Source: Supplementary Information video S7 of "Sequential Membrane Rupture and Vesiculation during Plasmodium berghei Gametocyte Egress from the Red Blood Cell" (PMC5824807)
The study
The authors film gametocytes (sexual-stage malaria parasites) of the rodent parasite P. berghei leaving the host red blood cell, a step that normally follows uptake of blood by a mosquito. The parasite lies inside two membranes: the parasitophorous vacuole membrane and the red blood cell membrane. Activated males normally make up to eight motile flagellar gametes; females make one non-motile gamete.

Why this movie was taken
It is one of several live recordings of single males (Male 3 in the paper's figure). Infected mouse blood was diluted 1:100 to activate the gametocytes, and observation started about 2 min later. Label-free differential interference contrast, 100x objective, high-speed camera; grey levels are optical contrast and no marker is used. Single panel with black side borders, other blood cells in the field. The exact parasite strain is not stated for this movie. No clock, scale bar or label marking the cell of interest is seen in the frames supplied; many file frames are repeats.

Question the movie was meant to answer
What happens to the host red cell, the surrounding membranes and the parasite during male gametocyte egress, and in what order?

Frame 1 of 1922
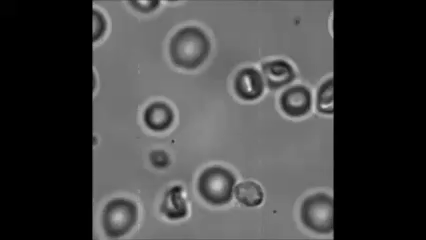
A malaria gametocyte in the blood sits nested inside two envelopes, the parasitophorous vacuole membrane and, outside it, the red cell membrane with its skeleton and haemoglobin. Dilution of the blood mimics part of the mosquito gut (cooler, higher pH, and in the insect also xanthurenic acid). In other work, these cues raise cGMP and calcium in the parasite; the male then replicates its DNA three times, builds axonemes in its cytoplasm and secretes vesicles, including perforins, that help open the membranes around it. This movie asks in what order the host cell, the membranes and the parasite change.

Activation should already be under way, since recording began about two minutes after dilution, but no free flagella are visible. Most neighbouring red cells still hold their haemoglobin, giving them dark, high-contrast rims. The misshapen cell in the close-up, with a curved internal body and a bright spot at its edge, could be an infected host or simply a deformed red cell. The pale, granular round cell touching a large red cell has little haemoglobin contrast, so it may be a gametocyte whose host has already lysed, or a white cell or platelet clump. A still frame cannot identify the male; membrane rupture or axoneme beating would.

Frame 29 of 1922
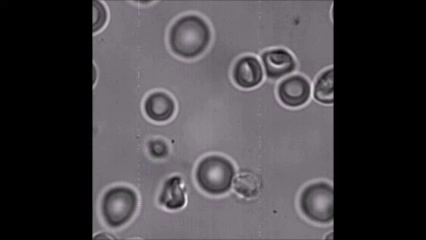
The pale, granular cell beside the large red cell now looks like a body held inside a separate, very thin envelope: its earlier firm dark edge has given way to an irregular granular mass, with a faint outline standing off it on the side away from the red cell. That favours a gametocyte inside a host that has already lost most of its haemoglobin, the outline probably being the red cell membrane or the vacuole membrane. A platelet clump would not be expected to have such an envelope, but a white cell is not excluded.

I would not call this a rupture, because focus shifted over the same frames and altered the rims of every cell. Neighbouring red cells keep their haemoglobin contrast, so there is no general lysis from the dilution. The misshapen cell keeps its folded form and bright spot, with no sign of opening. No flagella or beating axonemes are visible, so gamete release is not yet evident.

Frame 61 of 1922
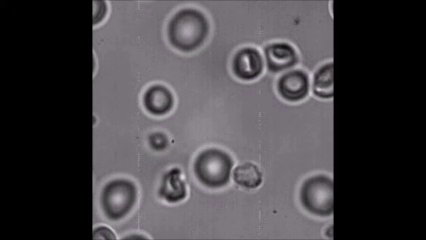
No step of egress is visible over this interval: the host cells keep their membranes and haemoglobin, and no flagellum beats free. All the cells shift together, which is carriage by the fluid or stage rather than parasite motility, and their rims change in step with focus.

The pale cell beside the large red cell regains a firm dark edge and its separate outline is no longer distinct, so my earlier reading of an envelope standing off a lysed host is weakened; that outline may have been a focus effect, and the cell's identity stays open.

The cell at the end of the cluster is another candidate. Its mottled interior lies within a still-contrasted rim, as expected of a parasite filling an intact red cell, though a folded red cell could look similar. If it is an activated male, axoneme assembly could be proceeding unseen inside, before either membrane opens.

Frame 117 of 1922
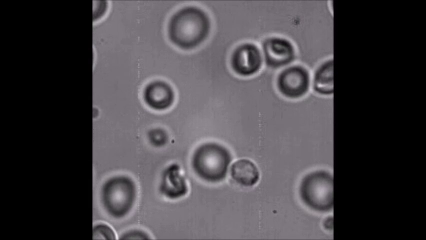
The pale cell beside the large red cell now shows small rounded lobes packed against one flank of its smooth, round body, outside the body's dark edge but inside the same outer contour. That fits a vacuole membrane already broken into vesicles while an outer envelope, probably the red cell membrane, still holds them against the parasite. In other work on P. berghei males the vacuole membrane opens first and vesiculates, and the red cell membrane follows (PMC7349110). Blebs on a dying white cell would look similar.

The lobes sharpen as focus moves through the cell and fade to a faint fringe as it moves back, so they may be older than this and I cannot say when they formed. Dark granules also come and go in the body; they may be haemozoin, the crystalline waste of haemoglobin digestion that gametocytes carry, although white-cell granules could look similar.

The body ends rounder than it began, but the focal plane differs, so I would not count this as rounding up on activation. The other red cells, including the mottled candidate, keep their haemoglobin contrast, and no flagellum is visible.

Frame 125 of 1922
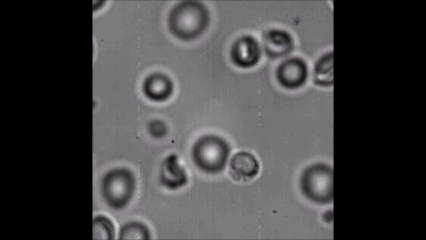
The pale cell's vesicles come back into view as a cap on the same flank of its smooth, round body, showing first as a few beads and then as a distinct cluster. Their return in the same place makes a lasting structure more likely than an optical fringe. It fits a surrounding membrane that has broken into vesicles rather than persisting as one sheet, and it strengthens the case for a gametocyte partway through egress. The vacuole membrane is the likelier source, since the vesicles still sit within a common contour, but without a marker I cannot exclude the red cell membrane, and blebs on a dying white cell would look similar.

Focus shifts over the same frames and resolves the cap, so this is not the moment it formed. Some marginal granules that I suggested were haemozoin may be these vesicles instead.

No beating flagellum is visible. The misshapen cell keeps its fold, and the neighbouring red cells keep their haemoglobin, so any membrane breakdown is confined to this cell.

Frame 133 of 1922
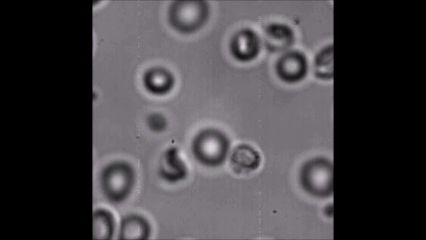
The pale cell keeps its cap of vesicles on the same side of the body, and the vesicles travel with it as all the cells drift together. They are therefore attached or enclosed, not debris passing by, which supports my earlier reading of a localised membrane remnant. Vesicles from a broken vacuole membrane could be held in place by a remaining red cell ghost, but a bleb cluster on the cell's own surface would look the same. The halo around body and cap is only optical, so it does not prove there is a ghost.

The beads blur into a lumpy mass and a paler, outlined area appears inside the body, which also looks less round. Neighbouring rims soften too, so this is probably focus and not vesicle fusion or a shape change. The pale area could be an enlarged male nucleus, or a white cell's nucleus. No flagellum is beating and no other host cell opens, so gamete release is still not evident.

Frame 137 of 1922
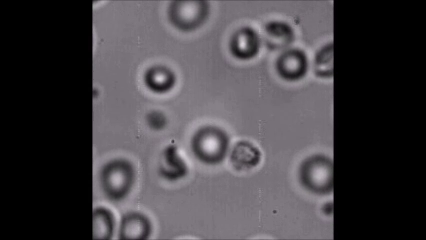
The pale cell's body and its vesicle cap now lie within one common rounded outline. The body's edge facing the cap has faded, so the lumpy material runs into the granular interior, while the dark edge on the opposite side persists. Neighbouring red cells keep nearly the same rims this time, so a focus change explains less than before. The body may have turned or shifted slightly against the cap, perhaps inside a residual red cell ghost, as a gametocyte loosened from its vacuole could do. A small tilt of the whole cell would look much the same, and the change is too slight to call axoneme beating.

The paler internal area persists but becomes irregular, which makes a discrete nucleus less convincing. The cell drifts along with its neighbours, no flagellum emerges, and the misshapen cell keeps its fold, so I see no gamete release.

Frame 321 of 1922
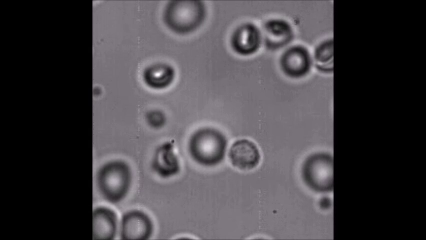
The pale cell's vesicles end up closer to its body, and no gamete has been released. The cap separates clearly again, as a row of beads along the flat side of a smooth, domed body, so the merged outline I described last time was probably a temporary tilt or focus effect. The body then becomes round and evenly granular, with the beads along its margin instead of projecting from it. Neighbouring red cells at similar focus change little late in this interval, so focus alone is a weaker explanation. The parasite may have rounded up or turned against vesiculated membrane, perhaps inside a residual ghost, but rotation of the whole cell would look similar.

The pale internal area gives way to general granularity, which further weakens my nucleus reading. No flagellum or clear axoneme beating is visible. The misshapen cell reveals an angular outline around its curved fold, but focus shifts there, and it does not lyse. Other red cells keep their haemoglobin contrast.

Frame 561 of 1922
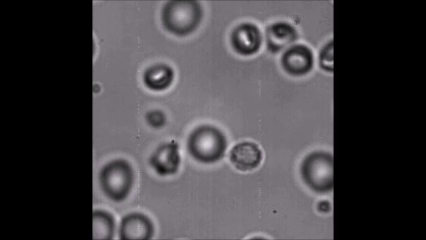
The pale cell's vesicles swing in and out of profile while its body stays whole, which looks more like the cell rocking or turning than a new step of egress. The beads bulge again from the same flank as before, settle back into an evenly granular disc, then end as a scalloped rim beneath a firmer dark edge. My last note's suggestion of rounding up against the vesicles is therefore weakened: their closeness did not last.

The cell does not swell: its diameter stays at about four-fifths of the large red cell's. That red cell barely changes contrast, so focus alone is unlikely to explain the turning. If this is the male, early axoneme beating inside could be rocking it, but passive rolling is as plausible, since other red cells also tilt slowly. A faint strand or speck bridges the contact at times, too slight to call a flagellum.

The misshapen cell steadily opens from a narrow fold to a broader, angular outline with a paler centre. It is probably turning too; its dark contrast persists, so it has not lysed.

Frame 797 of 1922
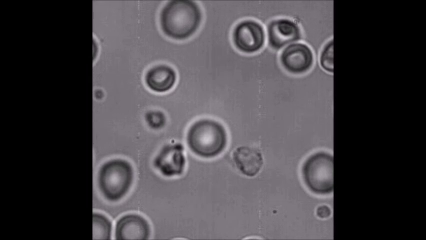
The pale cell has probably put out a first flagellum, while its host still looks dark-edged much of the time. A fine process appears on the side facing the large red cell, and it lengthens, shortens and changes angle again and again, although that red cell hardly moves. A passive tether would not be expected to change direction so quickly; a string of vesicles jostled from inside the cell remains possible. If it is a flagellum, this is the male gametocyte.

The contents of the body now rearrange quickly, and they keep doing so after the neighbours' rims have steadied, while those neighbours look the same from moment to moment. Axonemes beating inside would do this. The body goes from ragged to nearly round to a tapered, angular form, which an amoeboid white cell could also do.

The firm dark edge disappears early as focus shifts across the whole field and then partly returns, so that loss is not a rupture. At that focus the granular body lies within a second, thin outline, perhaps the red cell membrane or a fringe. The vesicle cap is no longer distinct; it may be turned away rather than lost. The misshapen cell's folds sharpen with focus, so the opening I described was probably partly optical, and it has not lysed.

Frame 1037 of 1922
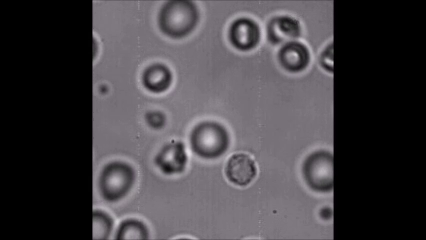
The male is beating a flagellum outside the cell while its body is still whole and, for most of the interval, dark-edged. The fine process on the side facing the large red cell now extends clearly, up to nearly half that red cell's diameter, and whips from one direction to another, straightening, hooking and shortening. Such motion identifies an axoneme, so the pale cell is the male gametocyte and not a white cell. The host membrane must already be open at least at one point, although the cell has not emptied or come apart; a small pore is the likely route, but the pore itself is not seen.

The process is then lost from view, while faint wisps appear on another side of the body. They could be the same gamete swung round or a second one.

The body shifts gradually round the flank of the large red cell, by about twenty degrees and farther than the common drift, so the beating is probably turning or pulling it. It rounds up, then becomes a smooth pale ring and finally a compact granular disc with beads along its margin. The ring appears as all cells lose contrast and goes as they regain it, so it is focus rather than a new membrane break. The mottled candidate and the misshapen cell remain unlysed.

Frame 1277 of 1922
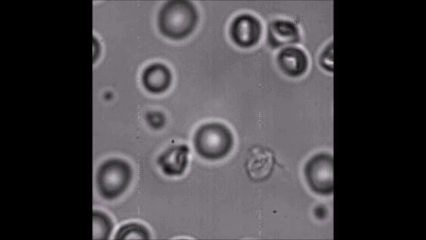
The male is exflagellating in full view, and its flagella are out before the cell loses its dark contrast. A flagellum whips from one side of a body that still has its firm dark edge, pointing a new way each time it is seen, with a dark knob when its tip is seen end-on. Then two flagella beat at once from different sides. Only afterwards, while neighbouring rims hold nearly steady, does the body fade stepwise to pale, with bright curved bands inside.

So a flagellum emerged through a host that was still closed over most of its surface. In other work flagellar beating starts at nearly the same time as the red cell membrane ruptures, and a male-specific perforin, PPLP2, is needed for that rupture (PMC7349110). The fading may be the rest of the red cell membrane opening and remaining haemoglobin escaping. But the body also starts to move off the large red cell as it fades, so beating may instead have lifted it to another depth, where it would look paler with no further lysis.

The curved bands may be axonemes or gametes still coiled within. I cannot count all the gametes, and none is clearly detached. The mottled and misshapen cells stay unlysed, so they are no longer needed as candidates.

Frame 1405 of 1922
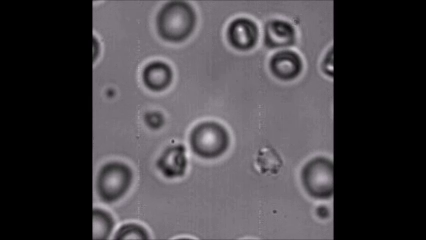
The male keeps beating gametes that are still anchored to it: long flagella now reach well beyond the body and whip to new positions. At first one filament shows beside the body, then a dark knob on another side, probably a flagellum seen end-on, and then long filaments from two sides at once, one reaching across the gap to the far red cell. That length, the rapid change of direction and the fixed bases fit axonemes beating in gametes held at one end.

Their pull probably moves the whole cell, which now stands well clear of the large red cell. The body briefly regains a dark edge twice while neighbouring rims stay steady. A lysed host cannot refill with haemoglobin, so these swings are probably changes of tilt or depth, and paleness alone is a weak sign of when the host opened.

The body ends angular, with dark grains, probably haemozoin, and bright beads along its margin that may be vesiculated membrane. No filament is clear at that moment, but filaments have dropped out of view and returned before, and I do not see a gamete swim free. Nearby red cells stay unlysed, so the opening remains confined to this host.

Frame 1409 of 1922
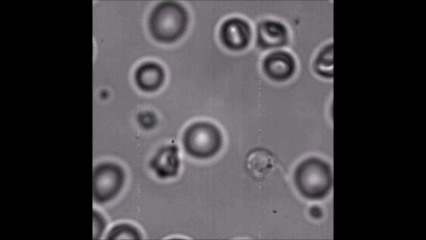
The male still has at least one gamete anchored to it: a thin flagellum runs from the body toward the neighbouring red cell on the side away from the large one. The filaments that dropped out of view had therefore not all left; at least one was out of focus, folded against the body or beating too fast to resolve.

The body goes from angular to round, so its angular look was not a settled residual body. Beating axonemes probably pull and release it. A dark ring with a bright inner line now bounds the granular body, as it did a moment before the angular phase. It may be the body's own edge seen at this depth, an emptied red cell ghost lying close to it, or a flagellum coiled round it; the frames do not separate these. A bright lobe sits just outside the ring and may be vesiculated membrane still attached. Dark grains, probably haemozoin, now cluster near the flagellum's base, suggesting the body has turned or its contents have moved.

Neighbours drift with the male and keep their rims, so focus explains little.

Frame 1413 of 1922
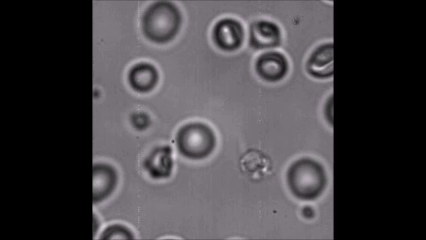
The male is still beating: within a few frames its body turns, and the flagellum that pointed toward the neighbouring red cell can no longer be followed. A faint streak now rises from the opposite side of the body. It could be the same gamete swung round or a second one, so I cannot say that the first has detached.

The single lobe I described last time is now a cluster: bright lobes crowd one side of a compact round body, which keeps most of its own dark rim on the other. This looks like membrane vesicles stuck to one side of the parasite, and their place has shifted because the body turned. Looped axonemes seen in section could also look like this. A faint scalloped outline beyond the lobes may be red cell ghost, but it is too weak to show a surrounding membrane. The dark grains are less distinct, probably because the body turned.

Neighbours drift together with unchanged rims, so focus explains little, and none has lysed.

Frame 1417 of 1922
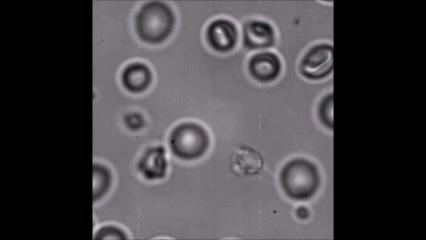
The male's body has turned again within a few frames, as expected if axonemes still beating in anchored gametes are rocking it. The smooth, dark-edged side of the body now faces the neighbouring red cell, while the bright lobes lie on the other side, the reverse of last time. A fixed optical fringe would not switch sides like this, so the lobes are real material. The simplest reading is that they are vesicles attached to the body and carried round with it; a body swinging inside a loose, emptied red cell ghost is possible but not needed.

A faint flagellum again runs toward that red cell, and the opposite streak is gone. The earlier loss of this process was therefore probably a beat out of view, not departure; one gamete swinging back or two alternating would both fit.

The clustered red cells only drift and keep their haemoglobin, so lysis remains limited to the male's host. No gamete is seen swimming free.

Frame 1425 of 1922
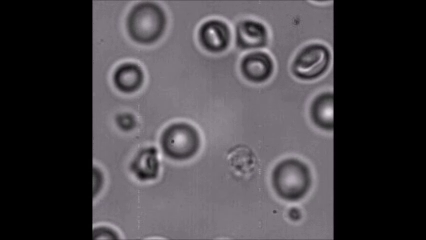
The male is still beating. Its flagellum first stretches farther toward the neighbouring red cell, lying as a slanting, slightly bent process that reaches that cell's rim, and then is lost from view within a few frames. Such fast reach and loss fits a gamete beating through the focal plane. It has vanished and returned before, so I do not call this detachment, although departure is possible.

While the flagellum is extended, the body shows concentric curved lines and a small bead projecting from its margin, with a faint outline beyond. The curves may be axonemes coiled inside the parasite or a gamete wrapped around it; the bead may be vesiculated membrane. The body then becomes loosely granular, with scattered dark grains, probably haemozoin, and a bright arc along one edge, so those curves were transient, as moving axonemes would be.

The male also drifts out of step with its neighbours, probably tugged by its gametes. The red cells keep their rims and none lyses.

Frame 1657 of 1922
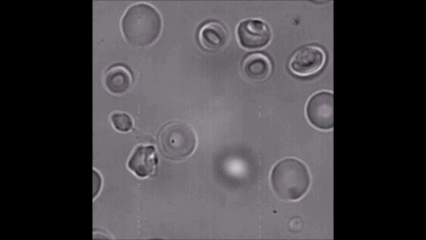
The male is still exflagellating, and its beating gametes have probably lifted it off the layer of settled red cells. Fine filaments trail from the body at first and are then hard to follow; later two flagella beat clearly at once from separate points, so at least two gametes are anchored. One of them, with a small knob at its tip, points toward the red cell on the far side.

Between these reaches the body goes from round to notched and back. The bright bands inside it keep changing, as coiled axonemes or gametes would. A bright lobe outside the body persists through the interval on the side from which the flagella extend, and it turns with the body, so it is more likely attached vesiculated membrane, perhaps left at the opening the gametes use.

The body stays resolved while its neighbours' rims blur, then becomes a featureless blur when they sharpen, so it lies at a different depth. The neighbours' sudden paleness is this refocusing, not haemoglobin loss. I cannot tell whether any gamete has detached. The thin beaded strand from the platelet-sized body is probably a platelet process, though a stray gamete is possible.

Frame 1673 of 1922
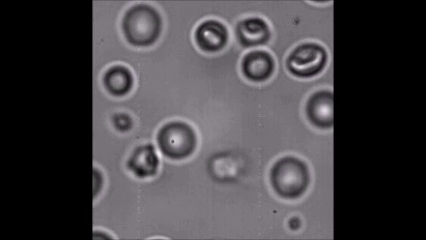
The male is still jostled by its gametes, probably with its body held above the settled red cells. The operator's refocusing supports that: as the red cells pass out of focus together and their rims turn dark and broad, the male resolves from a featureless glow into a lobed body with an incomplete dark margin. Its earlier smooth, round look was therefore defocus, not rounding up or loss of its contents.

The body also jerks back and forth and then off to one side while its neighbours hold their places, so fluid drift does not explain it; axonemes beating in attached gametes probably do. Late on, a very faint streak trails from the side the body is moving away from. It could be an anchored flagellum, but it is too blurred to count or to show a departure.

The strand beside the platelet-sized body fades with the settled layer, which favours a platelet process over a free gamete. The bright band sharpening inside the mottled cell is also refocusing; no other host lyses.

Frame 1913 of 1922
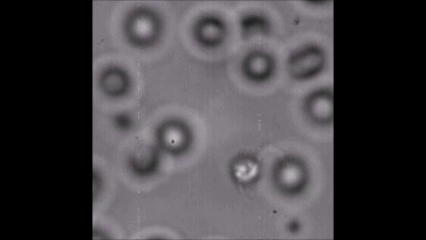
The male is still anchored to beating gametes almost at the end of the recording, and they have carried it across to the far red cell. It now resolves sharply while every settled cell is blurred, which confirms that it sits at a different depth. Fine flagella reach toward that red cell, then two beat side by side from the opposite direction, and later one trails away while another arches over to the red cell. At least two gametes therefore remain attached. A long upright flagellum midway crosses a camera streak in one beat, but it also bends and swings clear of it, so it is real.

Looped bands inside the body keep rearranging, as coiled axonemes would. A cluster of bright beads stays attached to one side as the body turns, and for a while trails behind a clear, ring-like body. Flagella often leave from that same side. The beads are probably vesiculated membrane held at the opening, though cytoplasm drawn out along a gamete could look similar. The body's stronger dark edge is probably focus, since the emptied host cannot regain haemoglobin.

I see no gamete swim free, so complete gamete release is not shown, and no neighbour has lysed.

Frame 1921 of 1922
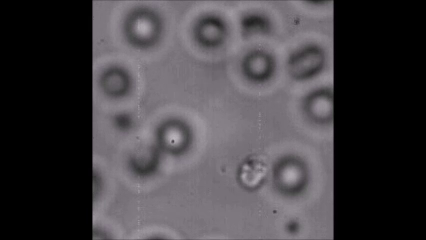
The male is still being pulled about by beating gametes as the recording ends, and its exit remains incomplete. The fine processes above and below the body give way to a blurred streak across the gap to the far red cell, where a small dark notch briefly marks that cell's rim, probably a flagellum touching or crossing it. The body then moves closer to this cell and becomes oval, while its neighbours hold their places and focus. Inside, the bright loops rearrange into a horseshoe, as moving axonemes would, beside a dark spot that is probably haemozoin.

No filament is clear at the end, but earlier ones vanished and returned, so this does not show departure. A faint speck appears on the side the male has left; it is probably a flagellum's tip seen end-on, as dark knobs were before, though shed material is possible.

Overall, vesicles lay beside the parasite first, a flagellum then beat outside a host that was still dark-edged, and the cell paled only after that. The frames do not show the moment either membrane broke. No neighbour lyses.

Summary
A male gametocyte lies inside the parasitophorous vacuole membrane and the red cell membrane. In other work, activation makes it replicate DNA, assemble axonemes and secrete proteins that open both membranes. Recording starts about 2 min after dilution; without a clock, I give file frames, not durations.

From frame 1 the male is paler than its neighbours but has a firm edge. Small vesicles cap one flank whenever focus resolves them, clearly by frames 73–93 and again from 121; they were probably there earlier. Until about 660 the cell rocks without swelling, at about four-fifths of the large red cell's diameter. From about 690 a fine process moves on the side facing that red cell, and by 805–925 it whips as a flagellum while the body is still whole and mostly dark-edged. From 1045 a flagellum beats in clear view, and two by about 1160. The body then fades stepwise (about 1160–1240) and moves off the red cell. From 1277 to the end flagella reach, vanish and return, a bright bead cluster stays attached to one side of the body, and the male is carried to the far red cell. I see no gamete swim free and no neighbour lyse.

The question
The movie answers it partly. The best-supported order is vesicles beside the parasite, then a flagellum beating outside a still dark-edged host, then loss of the cell's dark contrast, then long beating with gametes anchored. Vesicles held within the cell's contour before any flagellum fit vacuole membrane breaking before red cell membrane, as in other work, where beating also starts nearly together with red cell membrane rupture (PMC7349110). A flagellum outside means the host was open at one point by then, but no pore is seen. The later fading may be wider opening of the host, or the male lifting to another depth; its dark edge returns briefly at 1369–1381 and 1401–1405, so the fading alone cannot date lysis. A persisting red cell ghost is not established. DNA replication, axoneme assembly, the moment either membrane broke and complete gamete release are not shown.

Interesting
1. A flagellum beats outside before the host loses its contrast (805–1160). The gamete may leave through a small, stable pore that keeps most haemoglobin in, with wider opening later. I am confident of the order, unsure of the pore, and the cell was pale from the start. Absorption imaging at a haemoglobin band with a dye-entry assay would test it; males lacking the perforin PPLP2, which red cell membrane rupture requires (PMC7349110), would be a comparison.

2. Vesicles cap one side early (73–661), and beads stay on one side late (1413–1905), often where flagella leave. Membrane breakdown may mark one pole that becomes the exit; in P. falciparum, males align at a single red cell pore by one pole before leaving (PMC8853644). I am fairly sure of both clusters, unsure that they are the same one, because the cell rolls. Labelled vacuole and red cell membranes plus tagged perforin, imaged in 3D, would test it.

3. Gametes stay anchored long after emerging, and the male moves from one red cell toward another (1201–1921). Flagella may bind red cells and pull the body, as in exflagellation clusters. Movement by beating is likely, binding uncertain. Compare displacement with and without red cells, with their surface sialic acid removed, or with axonemes inhibited after emergence.

